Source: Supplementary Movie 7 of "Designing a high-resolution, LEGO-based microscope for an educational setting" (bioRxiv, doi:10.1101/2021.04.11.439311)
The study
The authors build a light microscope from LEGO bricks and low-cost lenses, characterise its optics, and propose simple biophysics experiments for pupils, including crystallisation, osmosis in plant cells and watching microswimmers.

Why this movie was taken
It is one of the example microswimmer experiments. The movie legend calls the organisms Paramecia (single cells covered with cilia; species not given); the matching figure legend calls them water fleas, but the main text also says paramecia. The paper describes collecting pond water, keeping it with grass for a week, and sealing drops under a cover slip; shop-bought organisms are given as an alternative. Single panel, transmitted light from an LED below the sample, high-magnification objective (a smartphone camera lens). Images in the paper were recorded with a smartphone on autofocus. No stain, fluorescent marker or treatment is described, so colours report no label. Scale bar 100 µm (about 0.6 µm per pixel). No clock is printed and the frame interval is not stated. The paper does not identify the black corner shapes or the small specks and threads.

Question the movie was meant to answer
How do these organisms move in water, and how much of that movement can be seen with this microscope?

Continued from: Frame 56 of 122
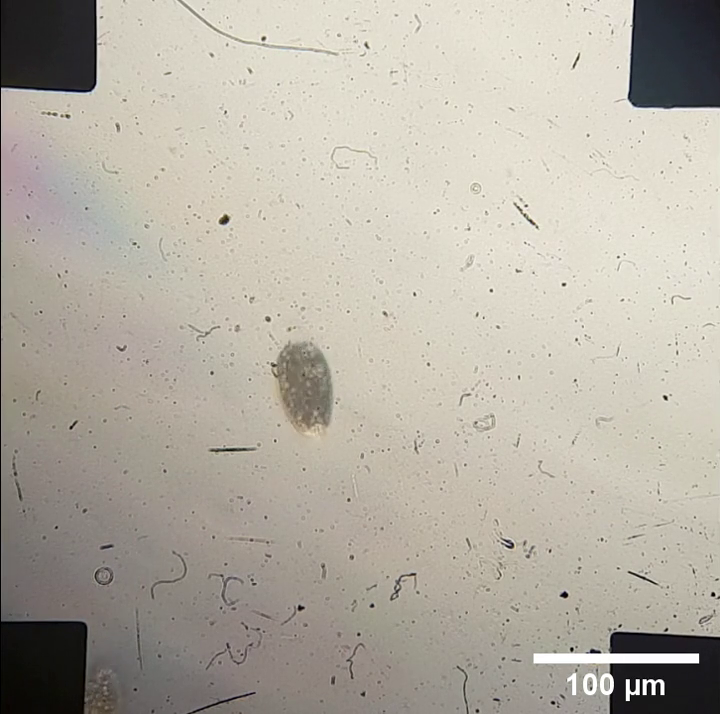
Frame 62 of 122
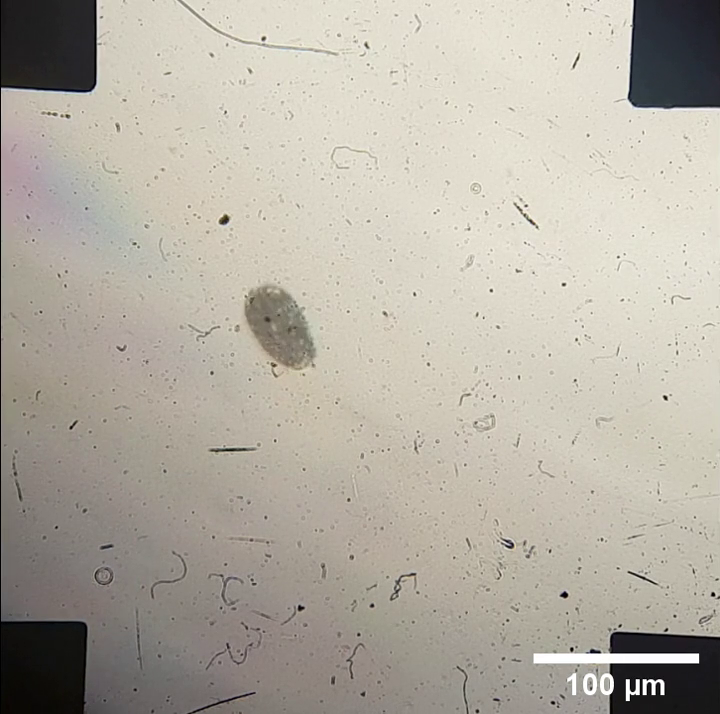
The central cell is still swimming backward at an unslackened pace, so its reversal looks sustained rather than a fading reaction to one touch. It retreats about 40 µm, rear first, at 6–7 µm per frame as in the previous interval, for a total of roughly 160 µm, nearly three body lengths. Its front swings another 20° or so left, gradually and without a new sharp pivot. Probably most cilia are still beating in reverse, with a small imbalance in thrust. In *Paramecium*, prolonged depolarization, for example in raised potassium, lengthens such backing [PMC4052044], but no cause is visible here. With its neighbour now gone, its alternating long and short steps cannot be checked against another cell, though uneven frame timing is likely.

The pale front tip fades and the light granules become less distinct as the cell crosses into differently lit water, so lighting or a change in tilt or focus is a likelier cause than rolling. The dark spot that seems to enter the cell is the same stationary speck seen earlier, so it is not a vacuole.

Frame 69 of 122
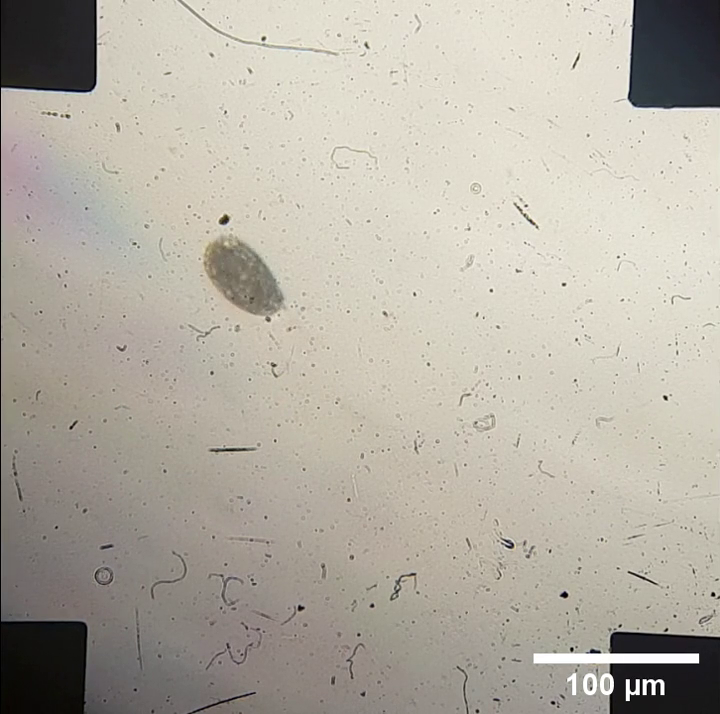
The central cell is still swimming backward, but its reversal may be starting to fade. It retreats another 37–38 µm, rear first, averaging just over 5 µm per frame against 6–7 µm before, with most of the slowing after the first long step. Calcium clearance weakening the reversed beat would fit, although drag near the glass or uneven frame timing could also contribute. The total is now close to 200 µm, more than three body lengths. Its front swings only about 10° further left and forward swimming has not returned, so ciliary thrust remains mostly reversed and nearly balanced around the body.

Pale inclusions look brighter toward one flank and the rear, but the granule pattern stays in place across the body over these 38 µm. The cell is therefore backing with the same face toward us, not rolling. Free-swimming *Paramecium* keeps spinning even during an avoiding reaction [PMC9946239], so these cells may be sliding along a surface or be flattened. Short hairs, probably cilia, fringe the trailing front, but their beat is unresolved. The stationary speck emerges past that front unmoved, confirming that it lay outside the cell, at another depth.

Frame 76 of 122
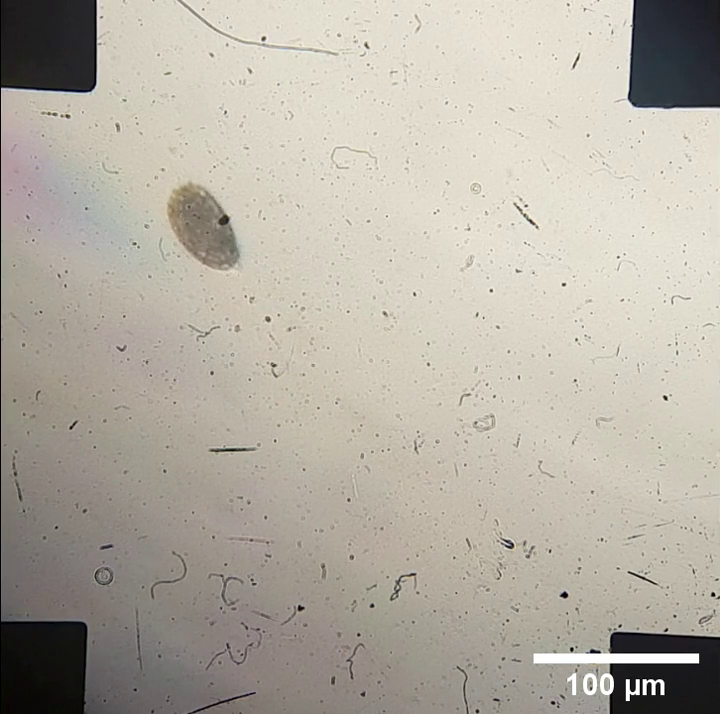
The central cell is still backing rear first, and the fading I suggested last time is not borne out. It retreats another 38 µm, at the same average pace of just over 5 µm per frame, bringing the total to about 235 µm, roughly four body lengths. Its cilia probably remain mostly reversed, perhaps because calcium entry is being sustained rather than cleared after a single depolarization.

Its front now swings about 10° to its right, mostly late, after the long series of left turns. A small change in the balance of thrust between its two sides could do this. The swing cannot be put down to rolling: the granules still hold their places across the body, and step by step the cell shows no net roll.

The dark spot now within the cell's outline is the stationary speck that lay behind its rear. The cell passes across it without displacing it, so it is neither a vacuole nor a barrier.

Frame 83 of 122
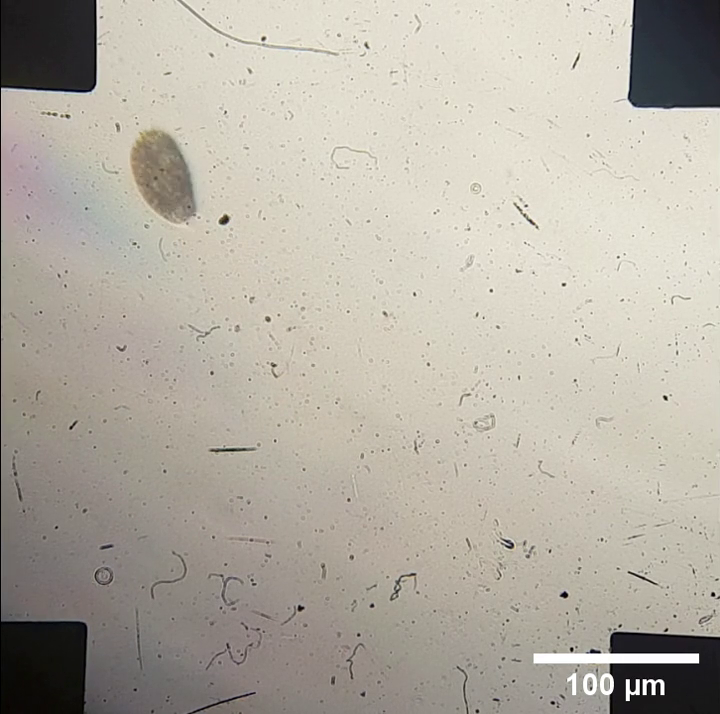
The central cell keeps swimming backward for another 38–40 µm, bringing its retreat to roughly 275 µm, about five body lengths. It averages 5–6 µm per frame, as before, so its cilia probably still beat mostly in reverse. A very short last step might be real slowing, but earlier short steps matched uneven frame timing. I have called the narrow end the front only because it led at the start; such long, steady travel with the blunt end leading leaves open whether this is a prolonged reversal or a return to its usual direction.

The narrow end swings another 10° or so to its right, so the rightward swing persists. The cell also slips slightly sideways, travelling about 8° off its long axis, as uneven thrust could produce. Pale inclusions appear to regroup, but between frames they shift across the body by only a few degrees of roll at most, so changing focus or lighting is likelier than continued rolling. The cell clears the stationary speck without moving it.

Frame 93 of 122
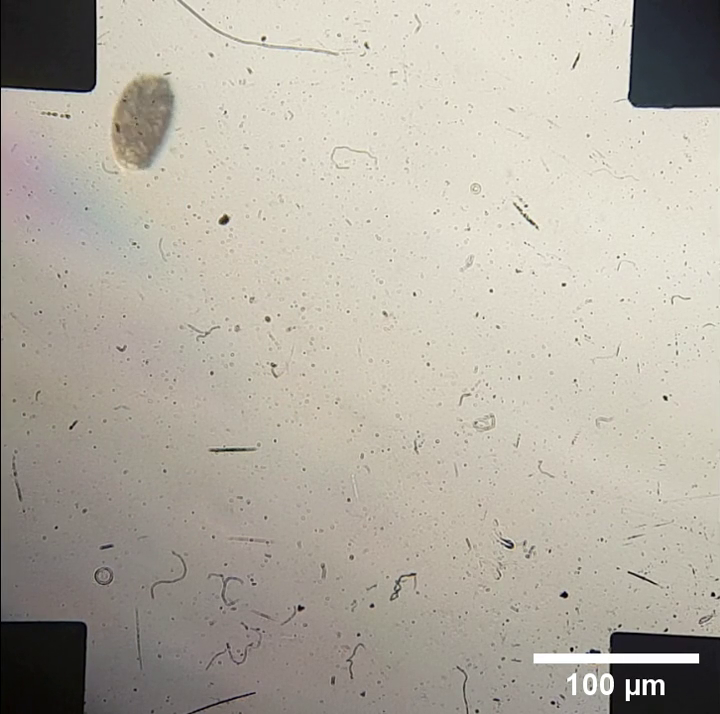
The remaining cell is still travelling blunt end first, but more slowly, and it now turns much harder. It covers about 36 µm at an average of 3.5 µm per frame, against 5–6 before, bringing this run to roughly 310 µm. The lull comes mid-interval and the last steps quicken again, so the slowing is not a steady fade; uneven frame timing could contribute.

The narrow end swings another 35–40° to its right, spread over the interval, and the path curves the same way while the body stays straight. Stronger ciliary thrust on the outer side of the turn probably drives this, since both the body axis and the course rotate. The rightward swing has now persisted through three intervals, with too little roll for a helix to explain it.

Pale inclusions stand out at the narrow end, then across the cell, as refocusing or lighting could produce. The dark spot on its flank is a stationary speck it swims across. With no pause before a new heading, its usual front remains unsettled.

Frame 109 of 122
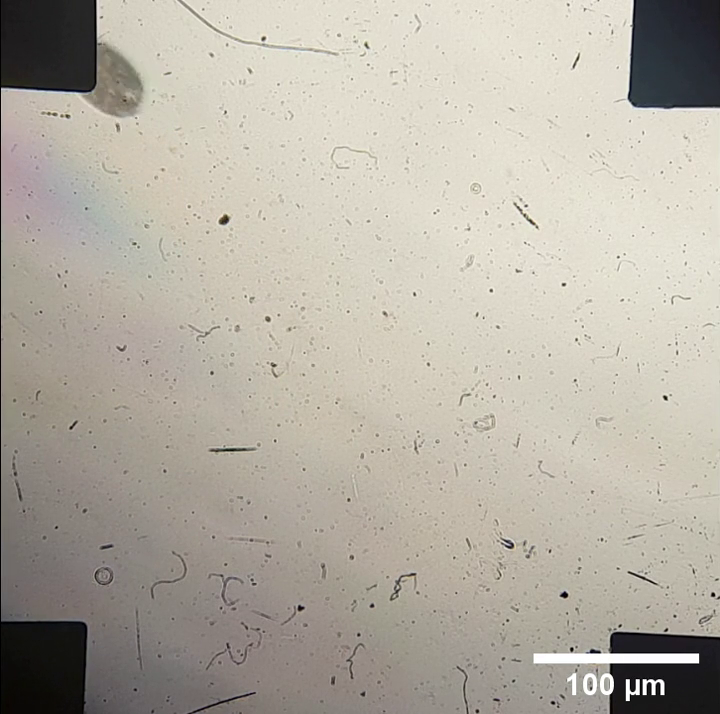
The remaining cell ends its long reversal with a pivot and then swims narrow end first again. It backs another 10–12 µm, then its midpoint nearly stalls while the two ends swing in opposite directions around it. Its narrow end turns right throughout, by roughly 130° in all, and from about midway the cell moves off behind that end, slowly at first, then about 15 µm over the last few frames.

This is the back, pivot and leave order its neighbour showed, also turning right. Probably ciliary calcium has fallen and forward beating has returned unevenly around the body, though what ended such a long reversal is unseen.

I left the cell's usual front open too long: the pivot makes it likely that the narrow end is the front and that the blunt-end-first run of over 300 µm was a prolonged reversal.

Its leading half is now hidden at the dark corner, so contact there cannot be judged.

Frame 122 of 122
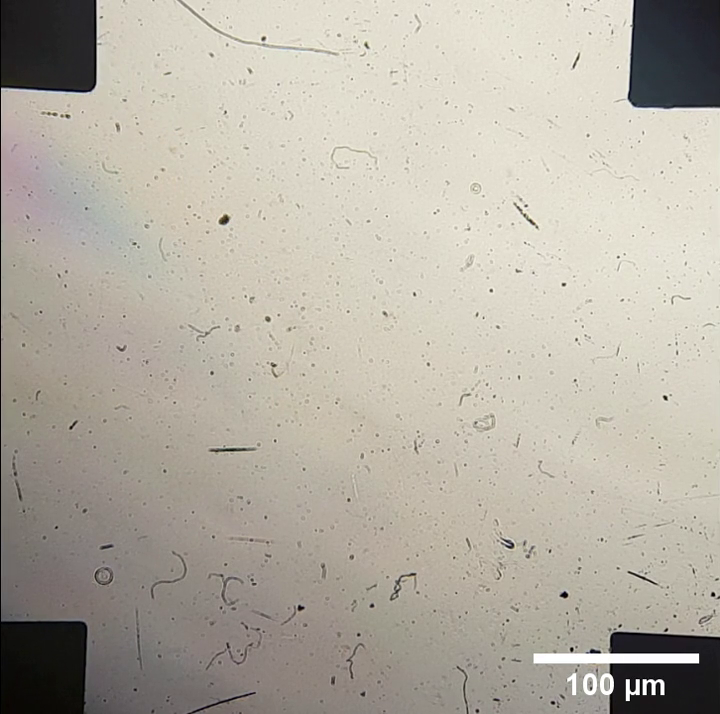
The last cell keeps swimming forward, blunt end trailing, and leaves view behind the dark corner, so its pivot did lead to a lasting new course. Its rear advances about 30 µm over six frames, roughly 4 µm per frame at first and faster in the last visible step. Most of its cilia have probably returned to forward beating. The corner is unlikely to be a wall at the cell's depth, since the cell slides behind it without visibly stalling, deflecting or backing up.

By about frame 118 no part of the cell shows, and none reappears. The surrounding specks stay where they were throughout, which again points to self-propulsion rather than flow.

For the movie's question, this microscope resolves gliding, steering, reversal and pivoting, plus hairs that are probably cilia. It also resolves the inclusions well enough to show that the two cells that could be followed glide with little or no rolling. It does not resolve the ciliary beat, and the calcium control I described remains inferred from *Paramecium*. Without a frame interval, swimming speeds cannot be given.

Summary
Ciliates swim by waves of beating cilia. Viscosity dominates at this size, so movement needs continuous thrust, and changes in beat direction or balance quickly become reversals or turns. No clock is shown, so times are frame numbers.

Three cells glided independently over stationary specks from frames 1–4 onward. The central cell curved right by about 100° up to frame 25, while the right-hand cell left the field by frame 31. From frames 15–18 the lower-left cell backed up, pivoted about 130°, and by frame 31 swam forward again. That course brought it nearly front to front with the central cell. Between frames 31 and 42 the lower-left cell slipped back briefly, then the central cell began a long retreat. The lower-left cell swam away, leaving around frame 56. The central cell backed for over 300 µm by the scale bar, pivoted at frames 93–109, and left narrow end first by about frame 118.

In *Paramecium*, calcium entry reverses the cilia and its removal restores forward beating [PMC9946239]. That probably applies here, but was not seen.

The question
The movie answers this partly. It clearly shows that these cells propel themselves: they glide on different headings among fixed specks (frames 1–15), steer with straight bodies (7–25), and back, pivot and resume forward swimming (15–31, and again 31–122). Inclusions keep their places across the body from frame to frame, even through steps of 20 µm, so the two cells that could be followed hardly roll. The pale flank or tip that seems to move around a cell keeps facing much the same part of the field as the cell turns, so it is mostly lighting.

The microscope shows short hairs that are probably cilia (21, 46, 69), but no ciliary beat, so beat reversal is inferred from the body's path. Depth is lost too. Without a frame interval, and with apparently uneven frame steps, true speeds cannot be given.

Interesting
The central cell's reversal covered more than five body lengths, against little more than half a length for its neighbour's. Its membrane may have stayed depolarized or cleared calcium slowly. *Paramecium* also backs for longer after repeated collisions in a dead end, or in raised potassium [PMC4052044]. The long retreat is certain, its cause is not. Following many cells in water with varied potassium and calcium, with timed video, would test this.

The central cell reversed just after its front passed within about 10 µm of its neighbour (31–42). Mechanical contact may have triggered it, but this is one encounter: *Paramecium* reverses in only about a tenth of contacts with pillars, and also spontaneously [PMC10206458]. Comparing reversal rates after many encounters with rates in isolated cells would help.

The cells may not be *Paramecium*. They measure 60–65 µm, small for that genus at 100–300 µm [PMC8208649], and they glide without the spin typical of freely swimming *Paramecium*. They could be sliding along the glass or be a flattened, crawling ciliate. I am confident of the lack of rolling but not of the size, because the bar in the companion movie makes brine shrimp larvae about 65 µm rather than about 400 µm [PMC1687188]. Checking the scale with a ruled slide, then silver-staining ciliary rows and mouth or sequencing 18S rDNA, would settle it and show how far *Paramecium* physiology applies.

